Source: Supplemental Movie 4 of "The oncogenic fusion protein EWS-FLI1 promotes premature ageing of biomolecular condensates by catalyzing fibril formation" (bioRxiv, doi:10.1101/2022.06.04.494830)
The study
The authors work with purified human proteins in vitro, without cells. The low-complexity domain of the RNA-binding protein EWS (EWS LCD) separates from solution into droplets called condensates. They test how added protein domains, including the DNA-binding domain of FLI1 and RNA-binding regions of EWS itself, affect these condensates.

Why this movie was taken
It belongs to a set of four comparing EWS LCD condensates under different additions. From the order in the text, this one most likely shows EWS LCD with EWS RRM-RGG2 (RNA-recognition motif plus an Arg-Gly-Gly-rich region), a comparison construct; the caption does not name it, and EWS RRM alone is possible. The related still-image experiment used 25 µM of each protein in 100 mM NaCl; the movie's exact conditions are not stated. Single panel, apparently transmitted light (bright-field), greyscale, no fluorescent marker. The round, dark-rimmed objects are the condensates. Scale bar 20 µm. Frame interval and total duration are not given.

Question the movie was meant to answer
How do the condensates behave over time with this construct present, including their shape, size, movement and any contacts between them?

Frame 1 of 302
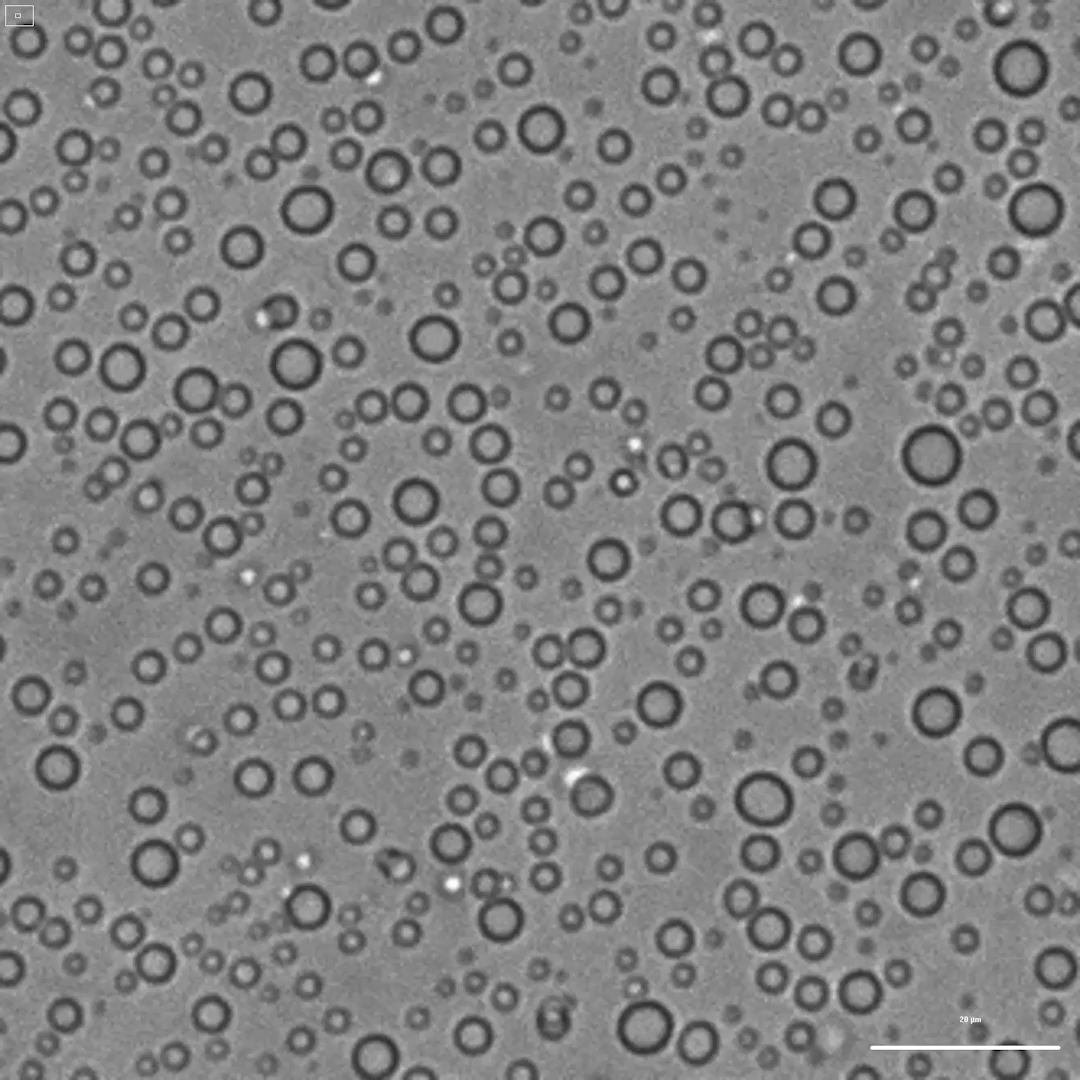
The EWS low-complexity domain has separated from solution into protein-rich condensates surrounded by a dilute phase that still contains free protein. Tyrosines in this disordered domain are the main drivers of its phase separation, and fresh droplets of the domain alone are fluid, recovering almost fully after bleaching within a minute [PMC10634919]. The added construct, most likely RRM-RGG2, carries arginines that could bind those tyrosines, as in FUS [PMC5927716], and so enter the condensates or alter their cohesion. Without a fluorescent label, its location cannot be seen here. The movie tests whether the condensates stay liquid: liquid ones that touch should merge and round up under surface tension, whereas gel-like or surface-stabilised ones should stick without merging.

Phase separation is already well advanced. About 350 condensates, roughly 1 to 6.5 µm across and typically about 3 µm, are dispersed and nearly all circular, as expected if surface tension has shaped a fluid. Most share one focal plane, so they have probably settled on or near the coverslip; bright spots and overlapping outlines are probably condensates at other heights. Several neighbours sit in pairs or short chains with separate outlines, and one large condensate is slightly oval, about 10% longer than wide, perhaps from a recent merger. The range of sizes could reflect fusion, uneven nucleation or growth from the dilute phase, which a single frame cannot separate.

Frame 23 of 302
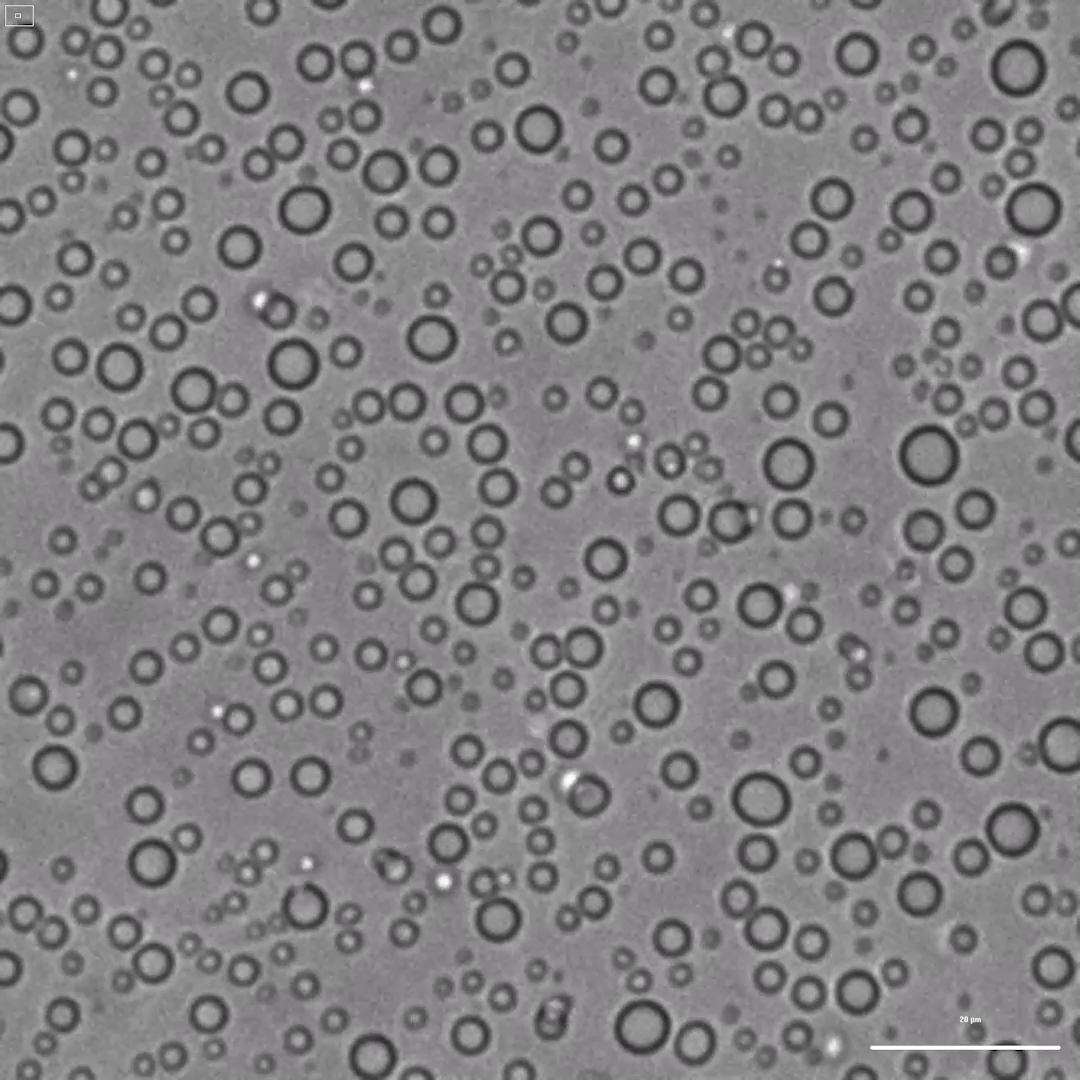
The condensate population is nearly static. About 94% of condensates stay within 0.1 µm of their starting place once a small common shift, probably stage drift, is removed, so they are probably held at the coverslip. Bright spots above or beside them still jiggle and relocate, and a few condensates slip about 0.7 µm or more independently, so unattached material remains mobile.

At least one contact ends in fusion. Toward the upper right, a small condensate partly overlapping a somewhat larger one at frame 11 is replaced at frame 12 by a single round condensate wider than either. Both partners stayed in view until then and the product is larger, so fusion is a better reading than one partner leaving focus. The neck itself closes between frames, which means this dense phase relaxes its shape as fast as the movie samples it: it is a fluid.

Many close pairs stay separate, perhaps because surface-held droplets never truly touch, or because their interfaces resist merging. The large oval condensate has not rounded up, so my suggestion of a recent merger is weaker; uneven adhesion could hold its shape.

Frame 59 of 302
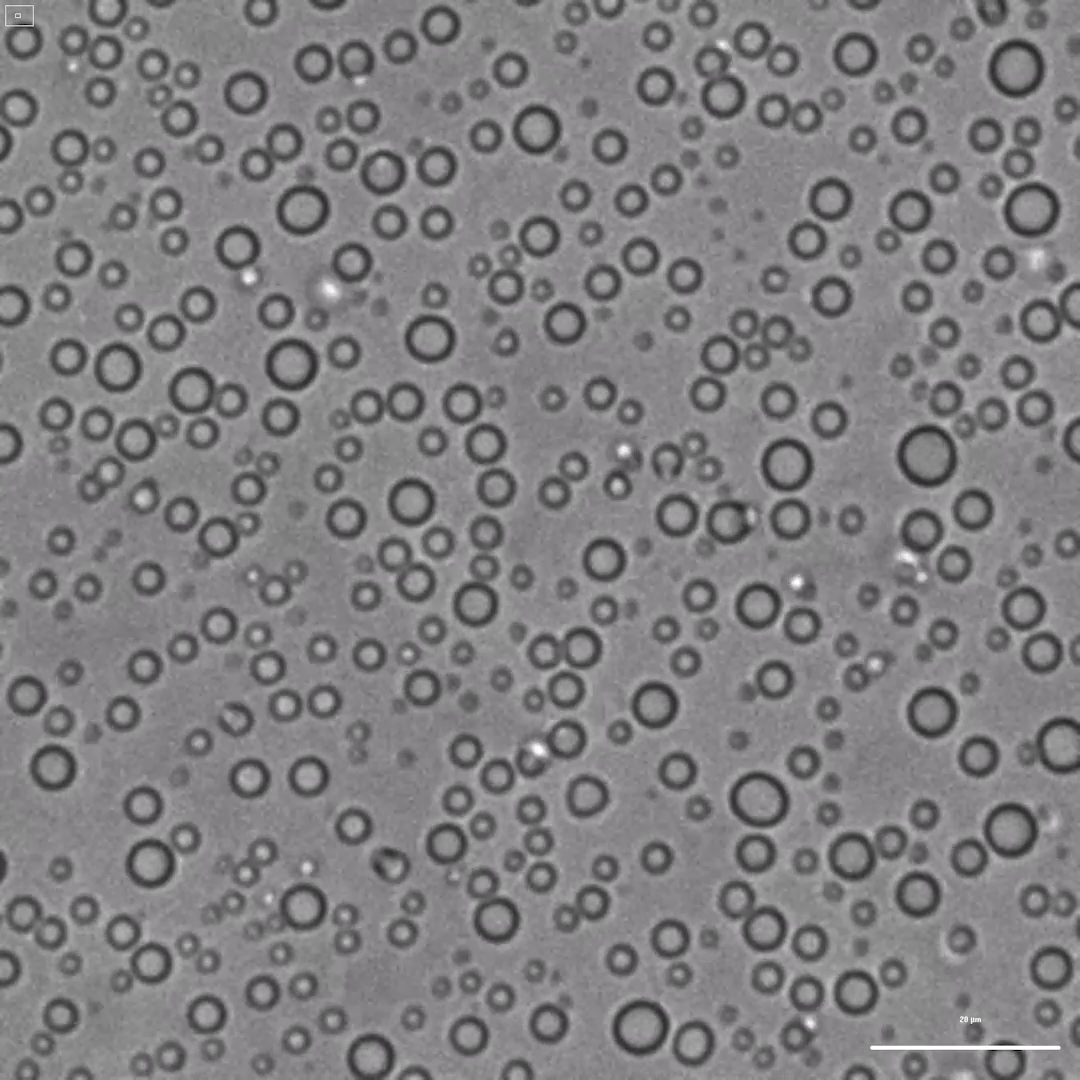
Neighbouring condensates are now clearly merging, so some contacts end in liquid-like coalescence. Near the lower edge, a pair about 2.9 and 2.7 µm across at frame 34 is one round condensate 3.6 µm across at frame 35, the size expected from their combined volume. At lower left, a pear-shaped body joins two partners at frame 54 and is round by frame 55. Just above the lower edge, an overlapping pair is oval at frame 44 and round at 45, and toward the upper right a small condensate is taken into a larger neighbour at frame 44. Once the interfaces join, rounding takes one or two frames, so the interiors flow easily relative to the movie's pace.

The partners differ in how they are held. In the lower-edge pair, one condensate wandered about 1 µm while the other stayed within 0.1 µm, and the product sits exactly where the still one was. In the overlapping pair the still partner was the larger one and the product stays there. Glass adhesion, rather than size, therefore probably decides where a merged body ends up.

These events are few: most close neighbours stay apart, probably because both are fixed and cannot make full contact. The large oval condensate and a rounded-triangular one keep their shapes, which fits pinned edges, though locally stiffer material remains possible. Bright suspended bodies still wander between the settled condensates.

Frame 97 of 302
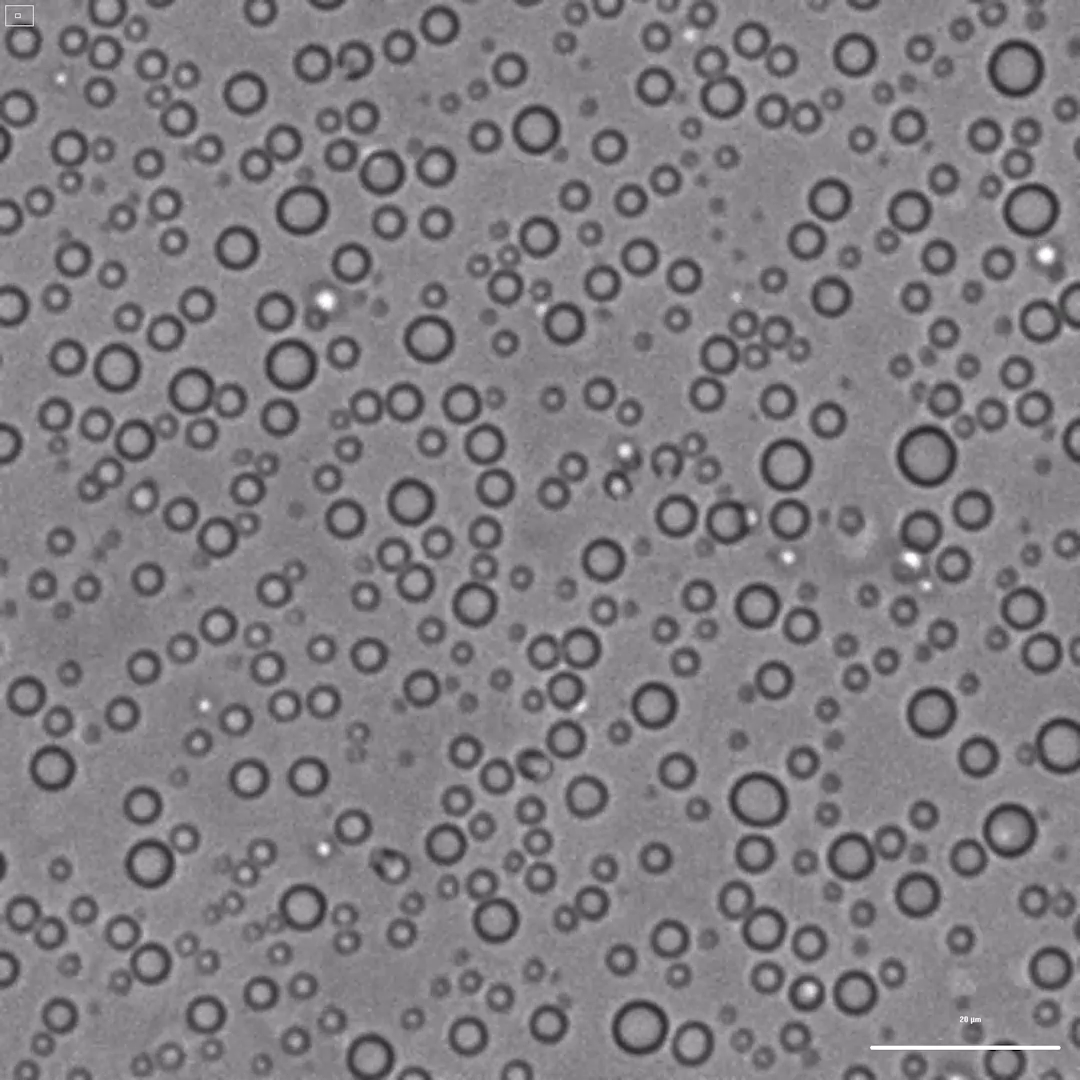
Mobile condensates are now both joining the settled layer and fusing with it. At upper left, a bright-centred suspended body descends beside a settled condensate, touches it by about frame 86 and is absorbed between frames 91 and 92, widening its host from 4.1 to 4.5 µm. Left of centre, a small condensate that had roamed by about 1 µm reaches a larger fixed one and merges between frames 94 and 95; the host is briefly oval, then round. Both products match the combined volume and stay where the fixed host was, so delivery of loose condensates feeds growth of anchored ones. At right of centre, below the middle, a bright body becomes a dark-rimmed condensate within about 20 frames and stays separate from its close neighbour, probably by sinking, since protein-rich droplets are usually denser than buffer.

Other contacts do not fuse. Below the centre, a bright body moves over a settled condensate, dims and leaves a dark arc across it, so the two probably overlap in height without yet sharing one interface. At lower left, a similar arc clears because the small body that made it slides off by about frame 66 and remains visible beside its host. Several older overlaps persist, so merging seems slowed by a trapped liquid film or a resistant interface.

Fixed lateral neighbours barely change, and the oval and rounded-triangular condensates remain unrelaxed. Most new contacts come from mobile bodies, above or between the settled ones.

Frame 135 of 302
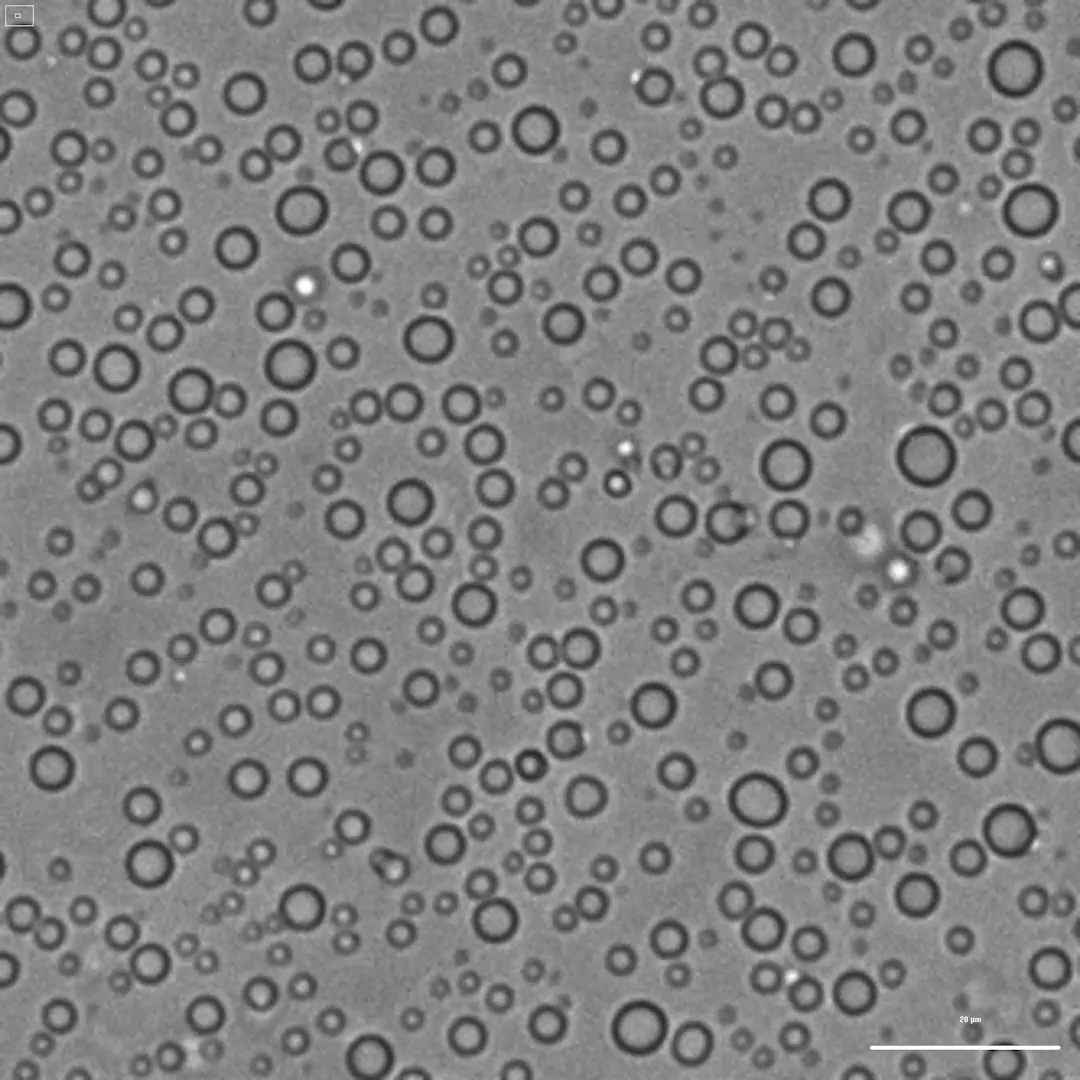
Contact from above still does not guarantee merging: most bodies that reach settled condensates slide off again. At lower right, a bright body moves from over a large condensate to its rim, and another shifts off a smaller condensate near the scale bar. The arcs across one condensate near the top and another just right of centre also clear because their bodies leave, and both remain visible nearby; the second goes straight on to the next condensate and overlies that one. None of these had fused, so a thin liquid film probably kept them apart and let them glide.

Delivery continues. At right of centre, a small bright body reaches a settled condensate and a persistent arc follows within about 12 frames. The arc-marked condensate below the centre becomes compact and thick-rimmed by about frame 103, opens into two offset outlines around frame 114, then closes up again. Its upper partner is therefore still a separate droplet that shifts on top of its host: a stack, not a merged body.

One abrupt change fits fusion: a condensate cut by the left edge of the field widens within a single frame, at about frame 109, and stays larger, although its partner is not seen. Most lateral neighbours and the oval condensate remain unchanged, consistent with adhesion limiting contact.

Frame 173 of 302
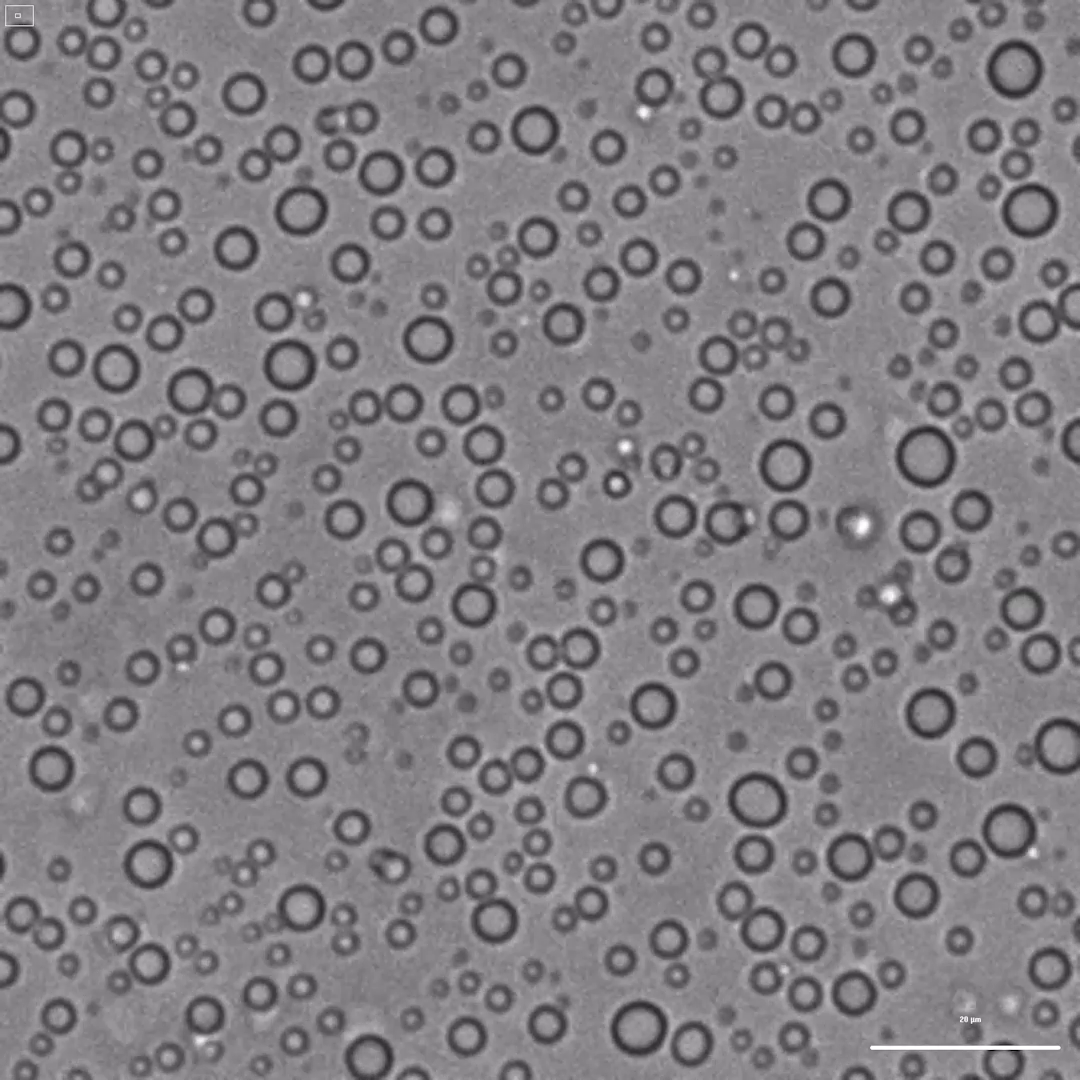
Condensates stacked on the settled layer are now coalescing after long delays. The compact stack below the centre, in contact since before frame 80, becomes one ordinary ring between frames 137 and 138. Its host was 3.1 µm across before the upper body arrived and the product is 3.9 µm, so the partner was absorbed rather than lost. Near the right edge, a body perched on a small condensate since about frame 112 likewise becomes a single ring between frames 166 and 167. Waits of roughly 50 frames followed by rounding within about one frame suggest that film drainage or an interfacial barrier, rather than stiff interiors, limits these mergers.

Other contacts still fail or persist. Arcs on two settled condensates to the right of centre clear because the small bodies slide off to the rim; one is visible beside its host by frame 160. A larger bright body sharpens as it descends onto a small condensate at right of centre, with no visible merger. A new overlap forms at upper left, where a bright body crosses one settled condensate and moves on to its smaller neighbour. Several old overlaps and the oval condensate stay unchanged.

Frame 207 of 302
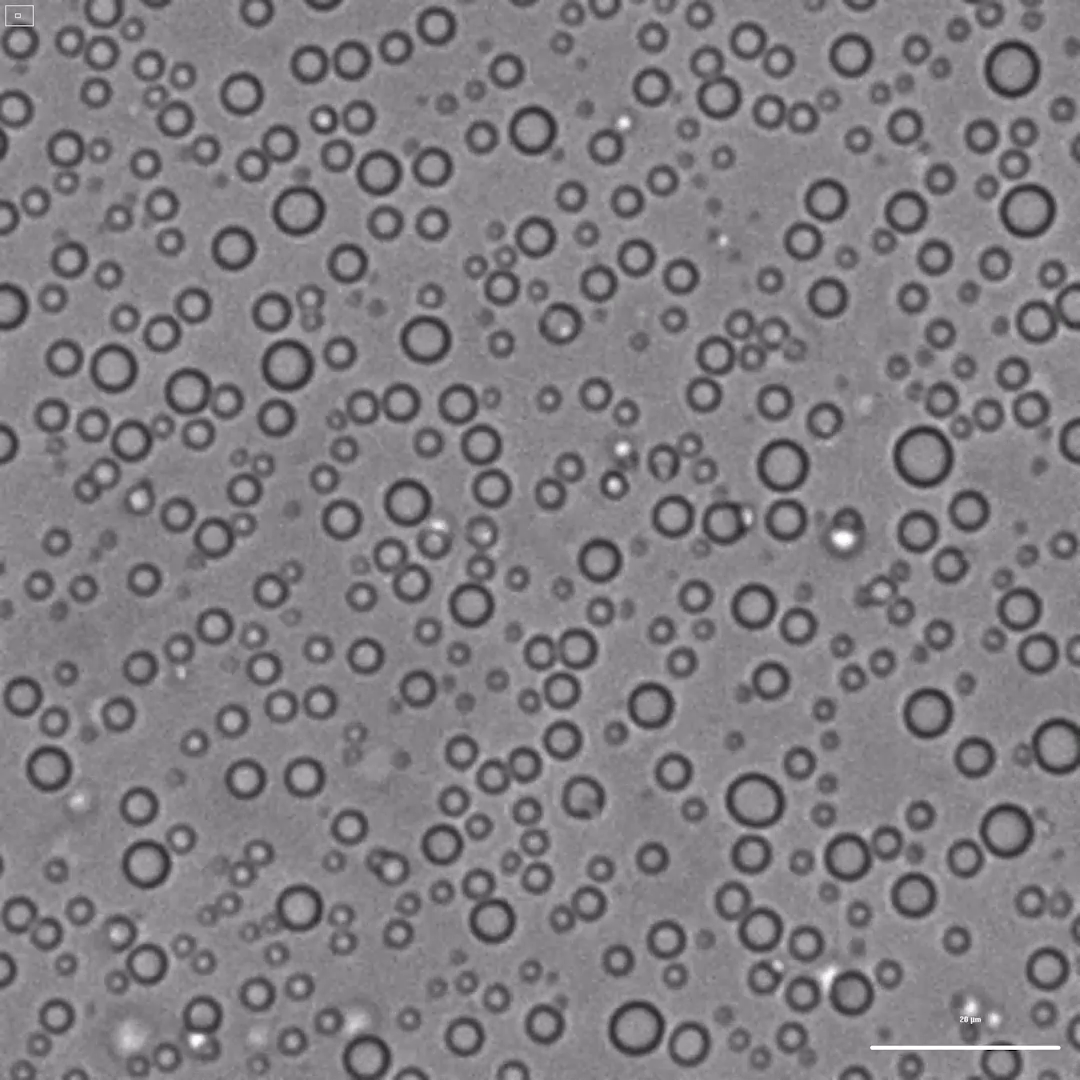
Arrivals from above now outpace visible mergers: condensates reach the settled layer but mostly stay separate. Below the centre, a small bright body crosses the rim of a settled condensate by about frame 184, then appears at its right side and later its lower right. It probably roams over the host's upper surface, held close by weak attraction or gravity but separated by a liquid film. Such mobility argues against immediate, rigid sticking.

At right of centre, a bright body becomes a dark-rimmed condensate among small neighbours, supporting the settling interpretation. A larger bright body shifts toward the edge of the condensate beneath it, still unmerged. The recent upper-left overlap becomes a compact ring with a bright centre, resembling the earlier long-lived stack, so alignment on top is as likely as fusion.

Most lateral pairs, several old overlaps and the oval condensate are unchanged. Contact thus remains a poor predictor of fusion; adhesion to glass and a resistant interface could both contribute.

